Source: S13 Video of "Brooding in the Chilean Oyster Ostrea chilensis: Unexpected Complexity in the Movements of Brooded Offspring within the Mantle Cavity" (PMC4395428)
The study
Females of this oyster keep their young free inside the mantle cavity for about eight weeks. The authors cut a 3–4 mm hole in the shell of living adults, insert a 2.5 mm endoscope tip and film food particles and brooded young on the mother's gills and labial palps, in brooding and non-brooding oysters and at different stages of the young.

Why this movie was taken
It is one of the recordings made at the labial palps, the paired organs near the mouth where particles are sorted before ingestion. The female is brooding veligers, the late shelled stage (6–7 weeks of incubation, mean shell size about 432 µm in the study). A related movie shows early embryos. Single endoscope view, xenon cold light, no fluorescent marker; the picture looks almost grey. Oysters were kept at 17–18 °C with microalgae as food. The opening label names the veligers and the female palps. No clock or scale bar is visible in the supplied frames; about two thirds of the frames are repeats.

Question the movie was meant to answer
How do the mother's palps and the veligers behave when they meet, and what happens to any material attached to the veligers?

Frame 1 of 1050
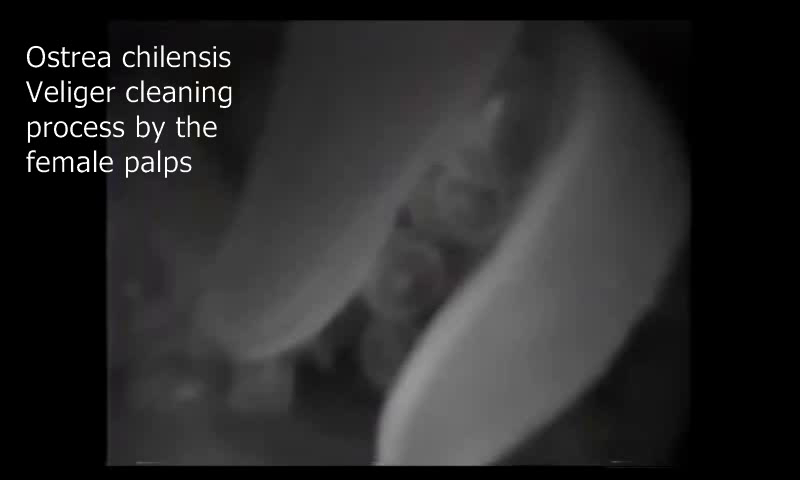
The mother's labial palps, muscular flaps flanking the mouth, are holding a small group of her late veligers in the cleft between them. In bivalves generally, each palp has a ridged, ciliated inner face that receives mucus-bound particles from the gills, sends some to the mouth and rejects the rest as pseudofaeces, while its outer face is smoother. The broad, smooth surfaces toward us are therefore probably outer faces, with the sorting ridges out of view.

In this species the young lie free in the mantle cavity, so the currents that bring food can also carry brood to the palps. A veliger has a two-valved shell and a ciliated velum, and at about 432 µm it is far larger than the microalgae the palps normally sort. Mucus and particles could foul its shell or velum, and the movie asks whether palp contact removes such material without the young being swallowed or expelled.

At this moment at least three rounded veligers are lodged between the two palp margins, some apparently touching them, and more indistinct bodies lie beyond the palp tip. A pale tag beside the uppermost veligers may be mucus or attached debris. One still frame cannot show transport, ciliary beating or cleaning; the title's "cleaning" remains the authors' interpretation to test.

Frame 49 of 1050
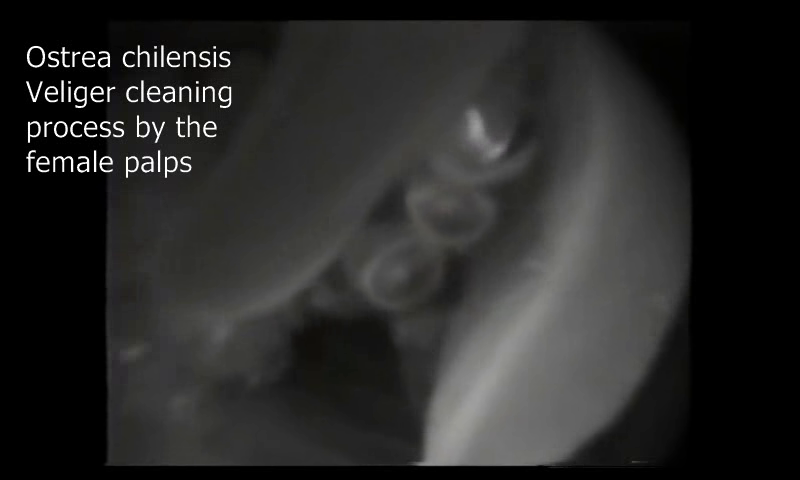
The palp on the far side of the veligers from the tip-bearing one is rolling its margin back and loosening its grip, probably by contraction of muscle in the flap. Its bright crest, which began as the edge beside the veligers, now lies inside a softer, dimmer band facing the cleft. This band may be the start of the inner face, though no sorting ridges are resolved. A change of viewing angle could contribute, but the veligers hardly shifted while the margin withdrew, which favours real palp movement.

The two clearest veligers stay almost in place, touching each other near the opposite palp, so the retreating palp was not firmly attached to them. Mucus or that other palp probably holds them. Beyond them, a bright curved patch has become prominent: it could be light reflected from a veliger's shell or attached material. Loose, irregular matter shifts near the opposite palp's tip, but nothing is yet seen being removed from a veliger.

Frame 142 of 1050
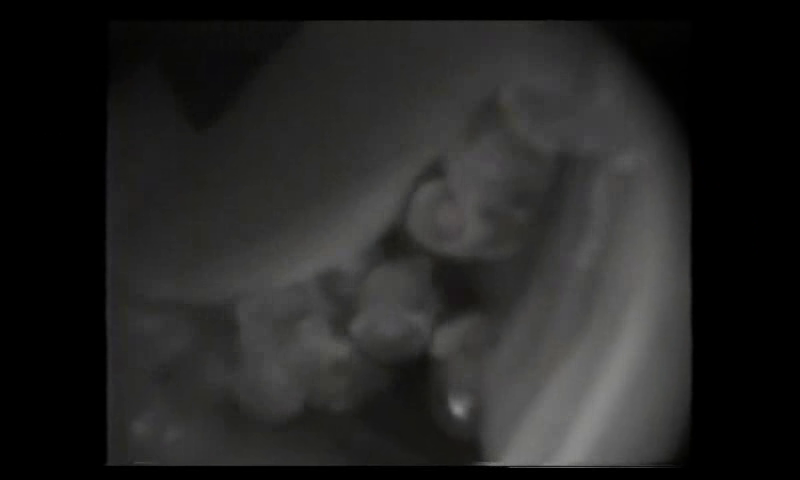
The mother's retreating palp keeps rolling outward, turning more of its sorting face toward the brood. The authors' labels name the band facing the cleft as the plicate surface and the area beyond the crest as smooth, confirming the earlier guess. That band widens gradually, which suggests slow muscular bending, although individual folds remain poorly resolved.

At the other palp's tip, a pale body comes to hang as a lobe from a ringed veliger. The lobe then narrows at its junction, breaks away as a rough, three-cornered piece nearly as large as a veliger, and crosses the cleft to the plicate side within about twenty frames, dimming and seeming to shrink as it goes. This is a visible separation between two bodies, and its course toward the sorting face fits a ciliary current. The piece could be mucus-bound material coming off the veliger, but a neighbouring larva turning and sinking out of focus would look similar, so it is a candidate for cleaning and not proof of it.

More young and loose, lobed matter then gather at that tip and come up against the original pair, which separates as further bodies crowd the upper cleft. The earlier bright patch disappears as its veliger shows a ringed outline, so it was more likely a shell reflection than debris.

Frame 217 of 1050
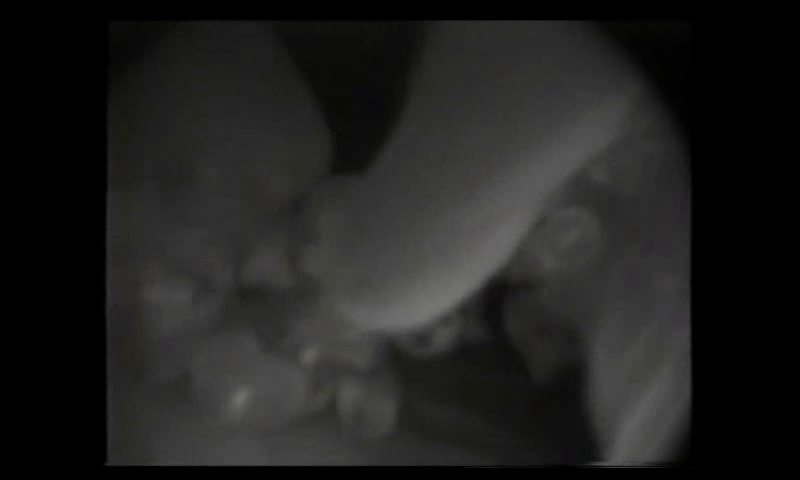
The tip-bearing palp now takes the active part, advancing its smooth-backed margin over the brood while the plicate palp, after a small early withdrawal, almost stops opening. The veliger nearest that margin is gradually hidden behind it, as slow muscular bending of the flap would produce. Another veliger, probably the one that lay along the plicate palp, turns and moves deeper into the cleft, coming to rest against the plicate side with its ringed outline showing. Cilia on the plicate face could be drawing it along, or palp movement could be pushing it.

Irregular material lies just behind this veliger, at one point apparently joined to it by a strand. It could be mucus or debris, but another veliger or an extended velum is possible. It stays close by, so no removal is visible.

The late, abrupt jump carries palps and veligers together, so it is mostly a shift of the view or the whole animal; the palp's tip moves further, suggesting some added curling.

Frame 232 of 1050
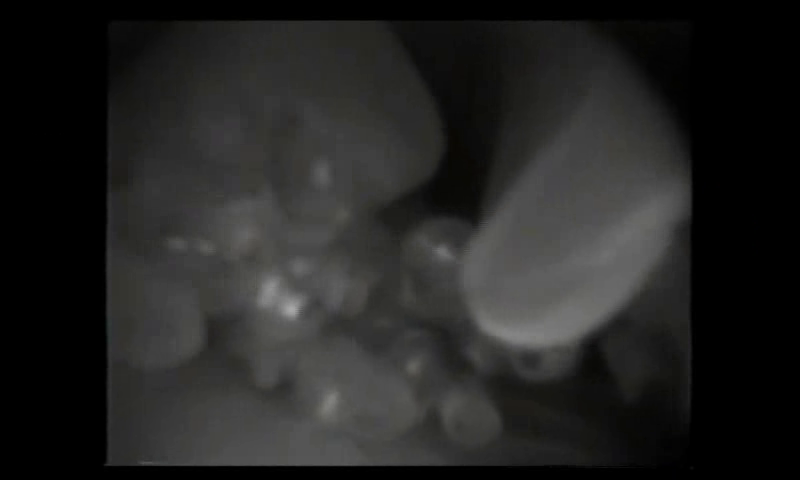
The tip-bearing palp swings its blunt end across the brood toward the plicate palp, uncovering young on one side and covering them on the other. Palps and veligers drift together, so much of the displacement is again a shift of the view or the animal. The palp tip travels about a third further than the young on the uncovered side, however, and its bright rim broadens beside a fainter crease, as muscular bending or twisting of the flap would produce.

A veliger at first largely hidden behind the tip emerges with a rounded outline and a shell-like glint, while the one by the plicate palp disappears behind the advancing margin. Another body with a dark centre, lying just past the tip, moves further than the rest of the brood but less far than the palp. The palp therefore slides past most of these young and probably drags this one part of the way, by contact or mucus.

Many more young or irregular masses show on the uncovered side, against a second smooth lobe, possibly another palp. Their strengthening glints are probably reflections from shell or mucus; no material visibly comes off a veliger.

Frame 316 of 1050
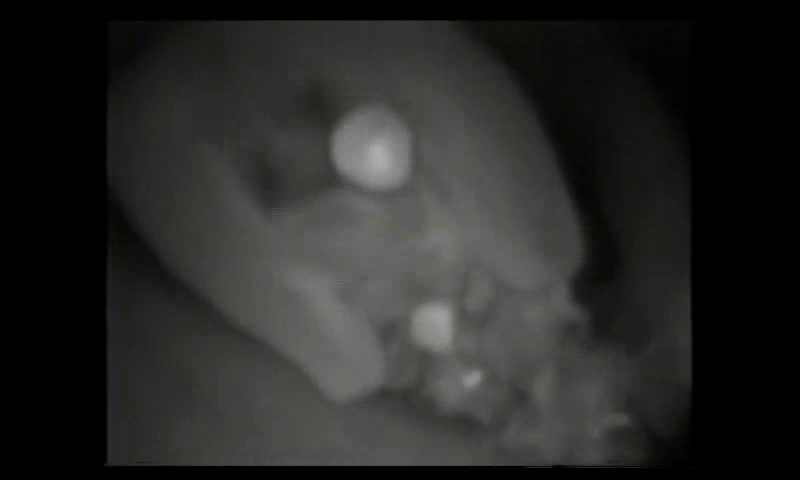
The mother's brood is in two-way traffic along a cleft between two palp-like flaps. The tip-bearing palp leaves largely because the view shifts, bringing into sight the lobe that earlier looked like a possible second palp and its partner. Once that shift slows, a bright, rounded veliger emerges from the depth of the cleft and moves tipward, outpacing the near flap and roughly keeping up with the far flap, which advances over the brood. Cilia or squeezing by the flaps could drive it.

Single ringed veligers go the other way. One lifts off the clump beside the pale tag, blurs with speed and passes over the near flap. Later a second comes from the mass at the tips, covers about two shell widths toward the flap bases in some sixteen frames while the near flap hardly moves, and starts across it. A blurred, rounded body also shoots over the brood from the water beyond the far flap. These larvae are far faster than the creeping mass, so a mantle-cavity current or their own swimming probably carries them.

Past the tips, the remaining young and irregular matter stay a cohesive mass, probably bound by mucus. The spiky tag vanishes as the second veliger sweeps across it; it may be covered or carried along, so its loss does not demonstrate cleaning.

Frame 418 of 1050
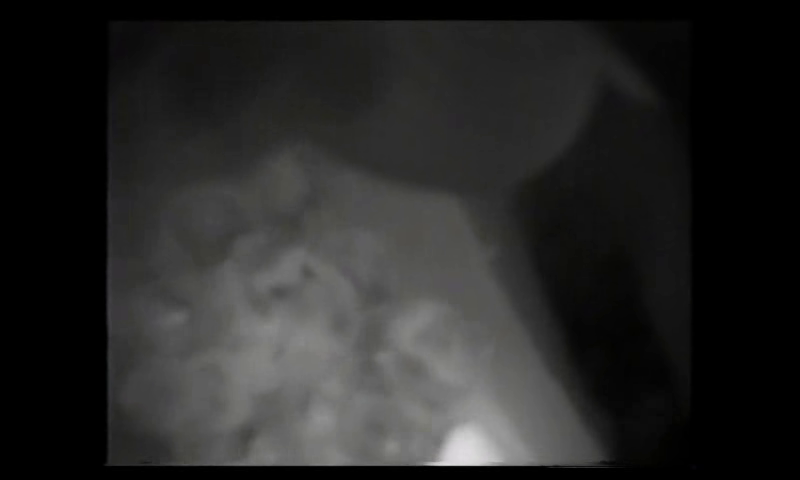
The mother is moving a crowded brood mass along her palp-like flaps, in the same tipward direction as before. A large view shift first brings this mass in from beyond the flap bases. Early on, the brightest veliger still outruns its flap; it then moves almost in step with the margin, so adhesion or crowding may be holding it.

Once the view steadies, a dim smooth lobe overhanging the flap bases hardly moves, while the young beside it slide away, exposing smooth tissue behind them. They also close the dark gap behind the bright veliger, then slow. This is real collective transport: the crowd hides the lower flap and stays together, probably bound by mucus. Cilia, flap squeezing or the veligers' own vela could drive it, but none is resolved.

Pale, irregular matter still lies among the ringed bodies. The exposed surface looks nearly bare, so no shed material is evident; transport is supported, cleaning is not yet.

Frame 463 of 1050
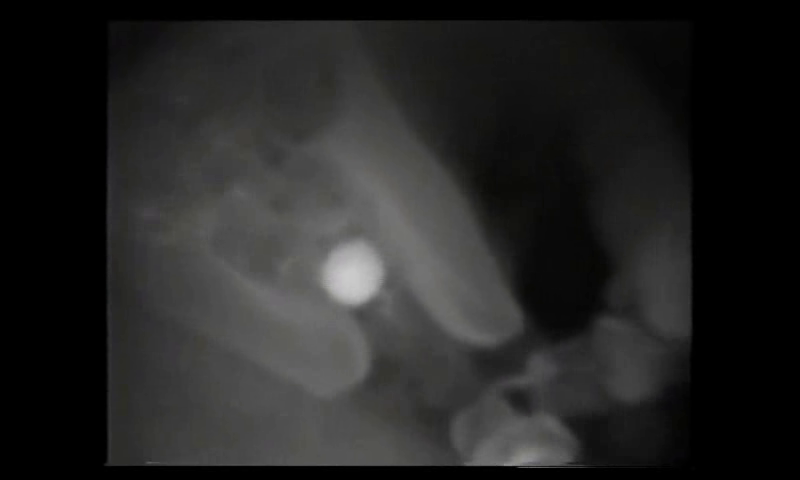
The mother's two flaps now hold the brightest body between their margins, while a separate cluster of young lies just off their free tips. Most of the apparent motion is a view shift, fast at first and then slowing. Against both flaps the bright body creeps only slightly tipward, so its earlier transport has nearly stalled, perhaps because the margins grip it or mucus binds it. It is the size of a veliger but smooth and without a ring; its outline earlier changed from round to faceted as it moved, which fits a turning larva better than a bubble.

During the view shift, a pale rounded body passes tipward through the open water beyond the far flap, against the apparent motion of the flaps and much faster than the held body. It is probably another loose veliger in a mantle-cavity current or swimming.

The crowd that covered the flap bases now looks dim and deeper in the cleft; changed angle or focus may explain this as well as movement. Off the tips, the young edge slightly away and are linked by pale strands, probably mucus. This fits delivery to the tips, although none was seen crossing.

A pale tag beside the bright body keeps its position there, then fades without visibly detaching, so cleaning remains unshown.

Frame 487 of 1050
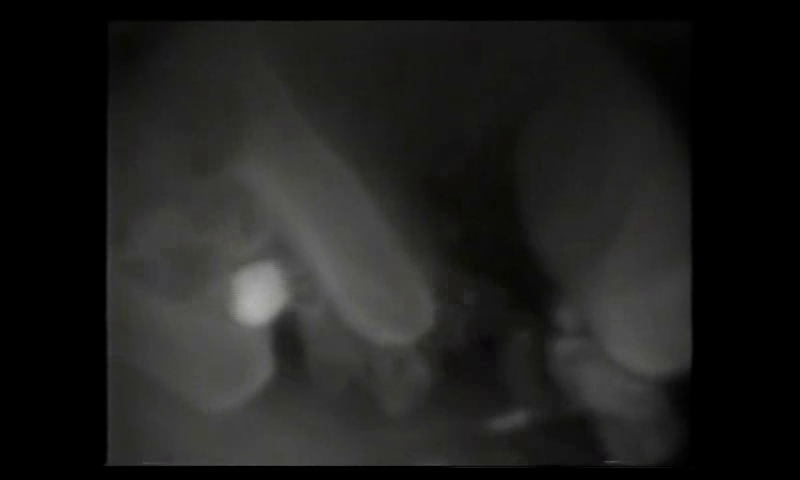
The mother's outer group of young is being pulled into two, and a strand between them snaps at one end. The strand first runs taut from a ringed veliger off the flap tips to the young beside a third smooth lobe, perhaps another palp. It comes free of that veliger and its end gathers into a short bright piece, while a much fainter thread still runs from the piece to the young beside the third lobe. This behaviour fits stretched mucus, so mucus probably does bind the brood here. It is a broken tether, not clear removal of foreign material from a larva.

The flaps mostly drift with the view, but the ringed veliger leaves sight beyond their tips while the other young end beside the third lobe. Mantle-cavity flow, ciliary currents or the veligers' swimming could carry them; different depths could exaggerate the separation.

The bright body stays near the margin of one flap, creeping slightly tipward along it, and almost keeps pace with the other, suggesting continued adhesion or trapping there. A dark gap opens beneath it, and a dim rounded mass, possibly a veliger, appears off the opposite tip. The flaps may be parting slightly or simply shifting across deeper brood; neither view shows active sorting.

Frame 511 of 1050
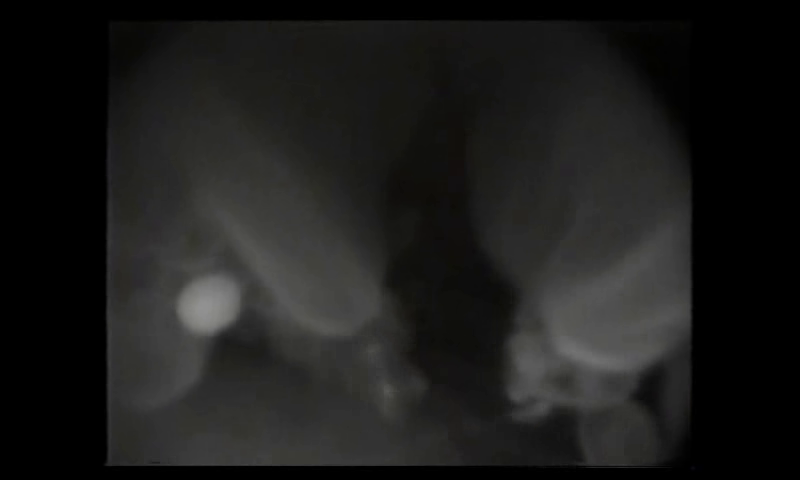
The mother's two brood groups are rearranging at the flap tips, apparently through mucus. The bright end of the broken strand is now drawn to the young beside the third lobe. At first the tissue mostly drifts past it; once the view steadies, it moves toward the cluster and ends against it. A faint line still joins the piece to the cluster on the way, so recoil of an elastic mucus thread is the simplest explanation, although ciliary flow or the veligers' own vela could help. Material is gathering on the brood here, the opposite of cleaning.

The irregular mass off the nearer flap's tip also moves late, sliding outward past the tip toward the gap and gaining small glints, perhaps from mucus or shell. It fits tipward delivery, but whether it contains a veliger is unclear.

The bright, smooth body creeps only slightly tipward between its flaps, so it remains loosely held. Beside the third lobe, a rounded, probable veliger comes into view beneath the cluster, mainly through the view shift.

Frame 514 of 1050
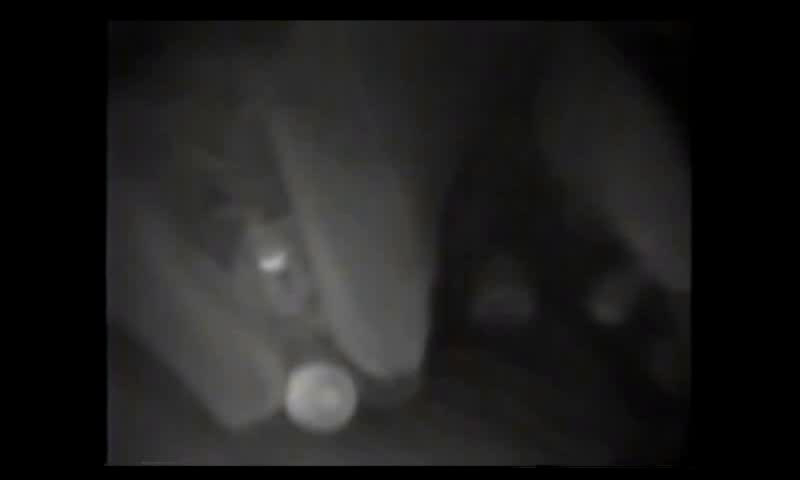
The mother's two palp-like flaps now hold a bright rounded body right at their free tips, with another body or cluster deeper in the cleft between them. The whole scene changes within a single frame, too abruptly for muscle or cilia, so this is most likely an edit or a jump of the endoscope. The time skipped is unknown, and no body can be followed across it.

If these are the same flaps and the same bright body, it has gone from between the margins to the tips, as continued tipward transport would produce. It now shows a paler centre inside a rim, which makes a shelled veliger somewhat more likely than a bubble, although a bubble can also reflect light this way.

The deeper body carries a sharp glint, probably from shell or mucus, and the dim bodies across the gap may be other young. The clusters and the pale piece seen before are no longer recognisable, but their absence is not evidence of cleaning.

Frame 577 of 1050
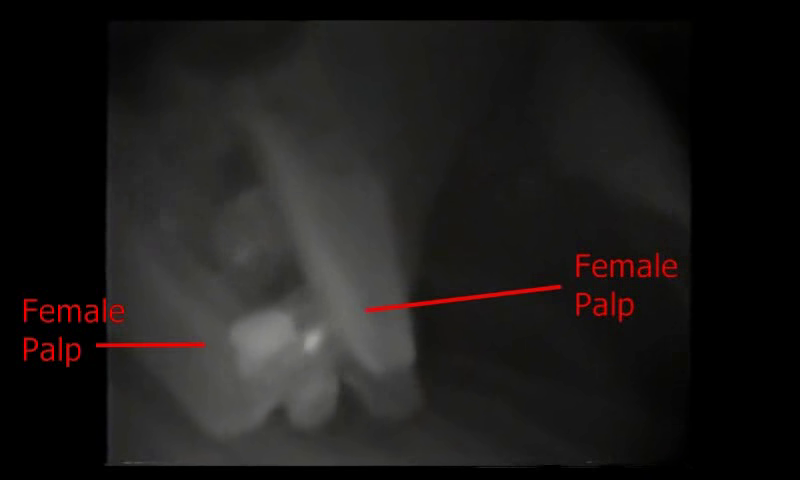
The veliger at the tips of the mother's palps, now labelled as palps by the authors, is turning in place. Its bright disc swings inward by about its own width relative to the tips and narrows from a round face to an angular wedge. As it does so, a dim lobed mass emerges from behind it and stays at the palp tips. The simplest reading is one larva seen first end-on and then from the side, its bright end pointing up the cleft, with little travel of the animal as a whole. The bright and dim parts could be shell and extended velum, in either order; another veliger uncovered behind it is also possible. A bubble would not turn like this.

Both palps shift much less than the disc, so they are not carrying it inward. The veliger's own velum, palp cilia or a mucus attachment could rotate it. The wedge then holds its place within the cleft.

Further in, a dim rounded body, probably another veliger, becomes distinct across a dark gap, while those beyond the far palp disappear from view. A small glint develops where the bright part meets that palp; shell or mucus could produce it, and no material is seen detaching.

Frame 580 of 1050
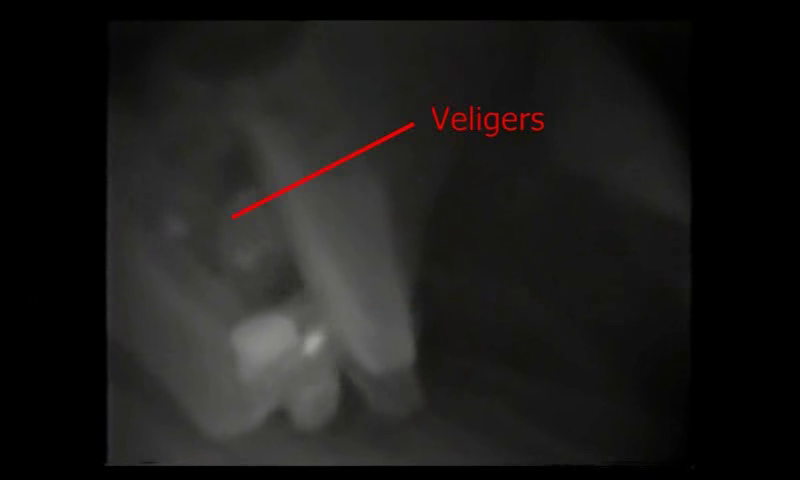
The mother's palps and the young between them barely change over these few frames, so the veliger that turned at the tips keeps its new orientation, with the lobed mass beside its bright end and the small glint still in place. Mucus or light pressure from the two margins could be holding it; this interval is too short to tell, and it shows no sorting.

What is new is the authors' label "Veligers", which points into the depth of the cleft at the dim rounded body I called a probable veliger. That supports the identification and places brood deeper between the palps, toward their bases. The plural suggests more than one there: a faint spot beside it, nearer the other palp, is slightly clearer and could be a second larva, though the change is small enough to be image flicker. The label does not settle what the bright body or the lobes are, and no material leaves any larva.

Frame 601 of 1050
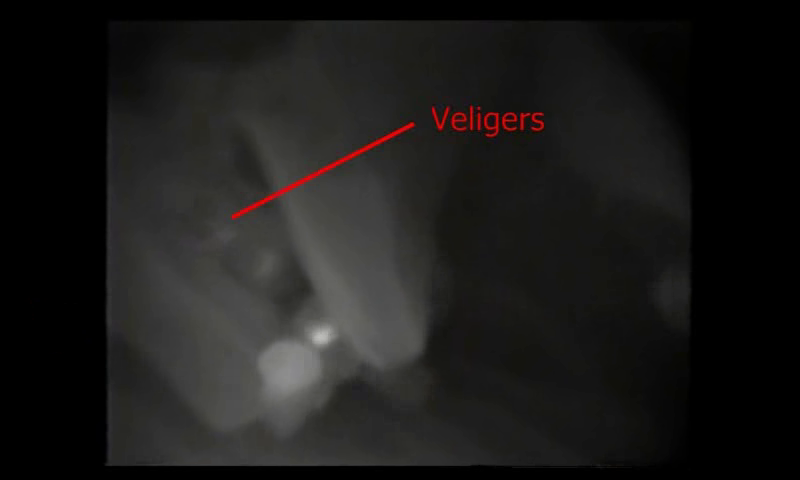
The veliger at the mother's palp tips is turning again. Its bright end swings back toward the tips and the far palp by about half its width, while both palps move only a few percent as far as that body is wide until a late, slight drift. The outline goes from angular to round, and the lobed mass changes from two bumps to a tapered patch beneath it. That mass stays at the tips throughout, so this is mainly a change of orientation with at most a short displacement. The lobes could be its velum or its shell, or another larva being covered. Cilia, mucus or the veliger's own velar beating could produce this back-and-forth; it looks like a larva loosely held at the tips and not like committed transport to or from the mouth.

Deeper in the cleft, the faint second spot closes on the labelled veliger, supporting a second larva, and a dim rounded body is uncovered beside the far palp. The glint thins, then abruptly brightens, as a reflection from turning shell or mucus would. Another pale body, possibly a veliger, appears well outside the palps. No material is seen leaving any larva.

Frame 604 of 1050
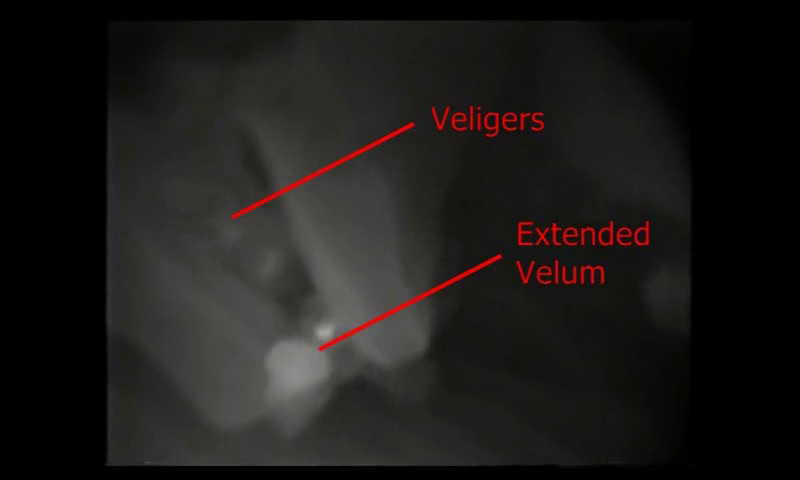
The veliger at the mother's palp tips is now identified by the authors as having its velum extended, so it is probably active rather than shut inside its shell while the palps handle it. The larva hardly moves: it, the glint and both palp margins shift slightly together, with at most a small extra creep toward the palp beside the glint.

The "Extended Velum" label ends at the bright body's edge, between it and the glint. This makes a bubble very unlikely, but does not show whether the velum is that edge or the bright disc itself. It favours the bright end as velum over the lobes beneath, since the pointer ends on the other side.

In veligers generally, the ciliated velum drives swimming and collects food, so its beating could have helped turn the larva earlier. No cilia are resolved here. The glint becomes smaller, more likely a changing reflection than material coming off.

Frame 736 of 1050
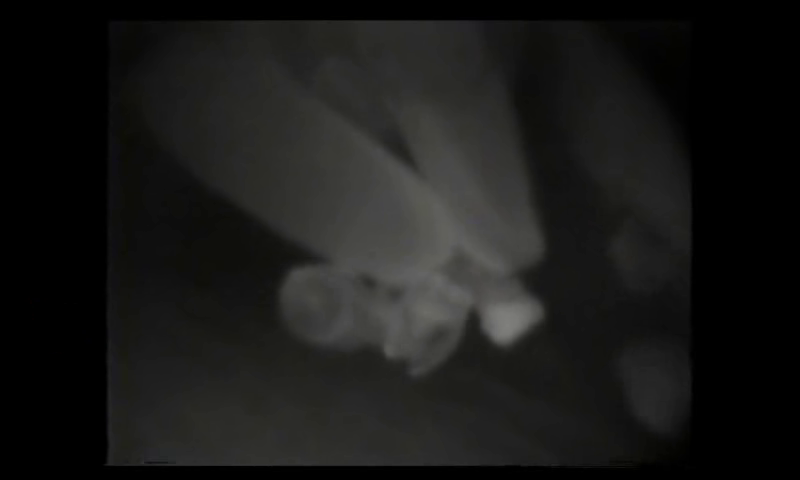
The mother's palps are closing at their tips and squeezing the cleft shut, probably by muscular bending, while the active veliger somersaults between them and ends just outside. At first its bright disc faces up the cleft, with a dim rounded body beneath it already at the tips. The disc then swings over that body to face us with a paler centre, and within about ten frames becomes a wedge pointing away from the palps, joined to them by dimmer material. The tips meet during this turn, and the near palp slowly slides across its partner. The young deeper in the cleft are hidden as it narrows.

The label's pointer follows the bright disc, so the disc is probably the extended velum itself, and the dim part is probably this larva's shell. Palp pressure, mucus or the beating velum could turn it.

Two other ringed veligers come into view, largely through a view shift, and stay against the near palp's outer side, probably held by mucus. One turns angular, with ragged projections: gaping valves, velum or attached material. The glint is lost early, but nothing visibly detaches.

